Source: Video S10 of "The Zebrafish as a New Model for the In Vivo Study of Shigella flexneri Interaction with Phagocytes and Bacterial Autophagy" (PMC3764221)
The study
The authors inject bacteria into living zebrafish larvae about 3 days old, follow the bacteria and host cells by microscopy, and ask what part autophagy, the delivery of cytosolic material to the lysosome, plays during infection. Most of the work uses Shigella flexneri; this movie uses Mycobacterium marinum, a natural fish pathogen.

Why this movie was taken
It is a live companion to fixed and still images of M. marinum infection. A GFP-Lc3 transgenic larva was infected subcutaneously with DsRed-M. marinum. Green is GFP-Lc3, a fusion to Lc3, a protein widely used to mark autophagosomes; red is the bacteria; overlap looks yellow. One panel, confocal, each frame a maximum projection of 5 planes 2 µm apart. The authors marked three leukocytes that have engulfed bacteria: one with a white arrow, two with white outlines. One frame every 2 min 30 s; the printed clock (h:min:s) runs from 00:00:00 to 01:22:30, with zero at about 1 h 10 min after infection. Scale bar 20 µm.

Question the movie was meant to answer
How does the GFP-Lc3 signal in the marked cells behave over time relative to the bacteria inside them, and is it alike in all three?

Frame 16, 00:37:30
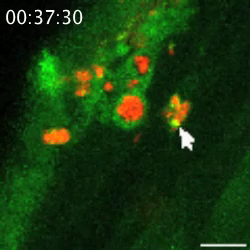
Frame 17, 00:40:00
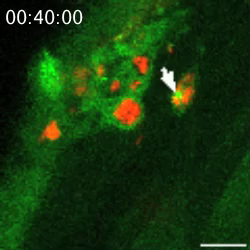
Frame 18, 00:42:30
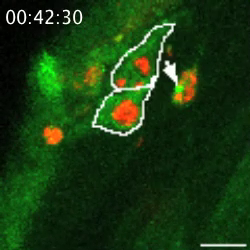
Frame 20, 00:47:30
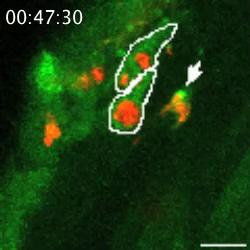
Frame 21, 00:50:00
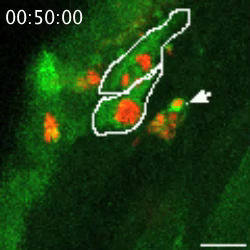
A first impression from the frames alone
Lc3 builds up at one pole of a nearly stationary bacterial spot with no visible leukocyte around it. Frames: the spot has little Lc3 at first, shows a yellowish end from about 00:37:30, and carries a distinct GFP-Lc3 punctum by 00:45:00 that brightens and persists to the end, beside rather than around the bacteria. Unlike the arrowed cell, it barely moves, so a projection of shifting cytoplasm is a poor explanation. No cytoplasmic GFP halo is seen around it. Late frames may also show weaker bacterial signal, which needs measuring. Inference: this could be a one-sided Lc3 cap or adjacent autophagosome inside a GFP-poor cell, perhaps an epithelial or stromal cell, or a thin process of the upper cell. It is the cleanest recruitment event in the movie and may lie outside a classical phagocyte.

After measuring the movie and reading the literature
Autophagy marker gathers at one bacterial end
In one living zebrafish larva, one tiny speck of tuberculosis-like bacteria gained a bright spot of the autophagy marker Lc3 at one end over about an hour, but the cell that holds it cannot be identified.

What cannot be tested comes first: the movie is a maximum projection with no host-cell, membrane or damage marker, so depth, host identity and mechanism remain open. Everything below concerns one speck in one larva.

Beside the upper outlined leukocyte lies a bacterial speck about 3-4.5 µm long, the size of one or two M. marinum rods. Its Lc3 signal rises gradually from 24±5 to 135±14 above background, starting nearer 20 than 37 minutes. The rise survives any bleed correction tried (3.6- to 5.5-fold). DsRed summed over the speck does not change, so neither refocusing nor bacterial loss explains it; its peak does slip slightly. Upper-cell cytoplasm brightens about 1.5-fold and deep background little. A bacteria-free green dot shows no significant trend, and the one other lone speck gains none, although its raw track is noisy near overlay.

The marker behaves as if attached. In 24 of 24 measured frames green is toward the same end. In frames 27-32 the bacterial axis swings from 85 to 23 degrees and the green swings with it, though three earlier or later frames disagree by 26-51 degrees. Whether this is a cap, a damaged-vacuole patch or a docked autophagosome is inference.

The host is unresolved. Late, faint GFP joins the speck to the upper leukocyte more than blur predicts in 4 of 5 clean frames, and the authors' outline crosses it in frames 23 and 26. Against my first reading, none of 12 earlier clean frames shows such a bridge, and several have a dark gap. The leukocyte may have come nearer, or a dim margin became visible. I give a phagocyte margin 0.55, a GFP-poor or non-phagocyte host 0.25. The first reader's 'no visible leukocyte' is fair early, not late. 'Nearly stationary' means about 6 µm of drift.

The source paper never mentions the speck; Fig. S4B shows it unmarked. Its caption says the outlined cells do not accumulate Lc3. If the speck belonged to one, that would need qualifying, but ownership is not shown. Video S8 showed mainly Shigella rings and coats in the frames viewed.

The kind of event is known. In Dictyostelium, Atg8 mainly decorates M. marinum poles exposed to cytosol (PMC6329560); Atg8 dots, patches and rings are described live; in zebrafish, small Lc3 vesicles commonly sit beside M. marinum. What remains new is one continuous, one-ended build-up followed in a living fish: a new case of a known kind.

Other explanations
1. Adjacent autophagosome or lysosome docked at the end rather than a cap (a version of the above, 0.4): for, round 2-3 µm punctum offset about 1.5-2 µm, known small vesicles beside Mm; against, early green overlies the upper red lobe; not resolvable. 2. Unrelated vesicle at another depth: 0.08; against, late co-rotation and joint drift; depth test cannot be run. 3. Focus, field brightening or bleed-through: 0.03; against, flat red, control dot and speck, robust to bleed factor. 4. Non-phagocyte (epidermal, stromal) or GFP-poor host: 0.25; for, dark gap in all early frames and slow motion; against, late bridge; no marker. 5. Extracellular bacterium or one in debris that the leukocyte reaches late, Lc3 delivered then: 0.15; for, bridge appears only late and gap narrows; against, Lc3 begins to rise before any bridge is detected.

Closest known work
Nearest: PMC6329560 (opened), M. marinum in Dictyostelium: Atg8 and ubiquitin predominantly decorate poles exposed to cytosol. Same: one-pole Atg8/Lc3 on M. marinum. Differs: amoeba, that panel fixed at 8-24 h. Left as new: one followed, roughly hour-long, one-ended build-up in a live fish at 1-2.5 h. Also opened: PMC10181826 (TrafE at poles from 1 h, cites polar ubiquitin and Atg8). PMC5407849 (live Atg8 dots, patches, rings at 1.5 h, proposed stages). PMC7694021 (review, zebrafish, ~1 µm GFP-Lc3 vesicles beside bacteria and larger ones containing them). PMC6413957 (zebrafish GFP-Lc3 puncta often close to Mm, transient). PMC10047064 (DRAM1 punctate then enveloping, with LC3, mouse macrophages). PMC11731705 and PMC7710011: time-lapse LC3 on M. tuberculosis in macrophages, including lasting LC3 structures near bacteria.

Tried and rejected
Focus, field brightening, bleed-through. Chance overlap (co-rotation). Loss of bacterial red. Strict immobility. My first claim that a GFP sheet joined the speck to the upper cell throughout, including frame 14, failed a blur test early (0 of 12) and is withdrawn; only the late bridge stands. The blur test is rough: its predicted tails overshoot early (mean -24), so it may miss a weak early sheet. Gaussian green fits in frames 1-8 are noisy and frame 4 catches cell edge. Overlay-covered frames were excluded or down-weighted.

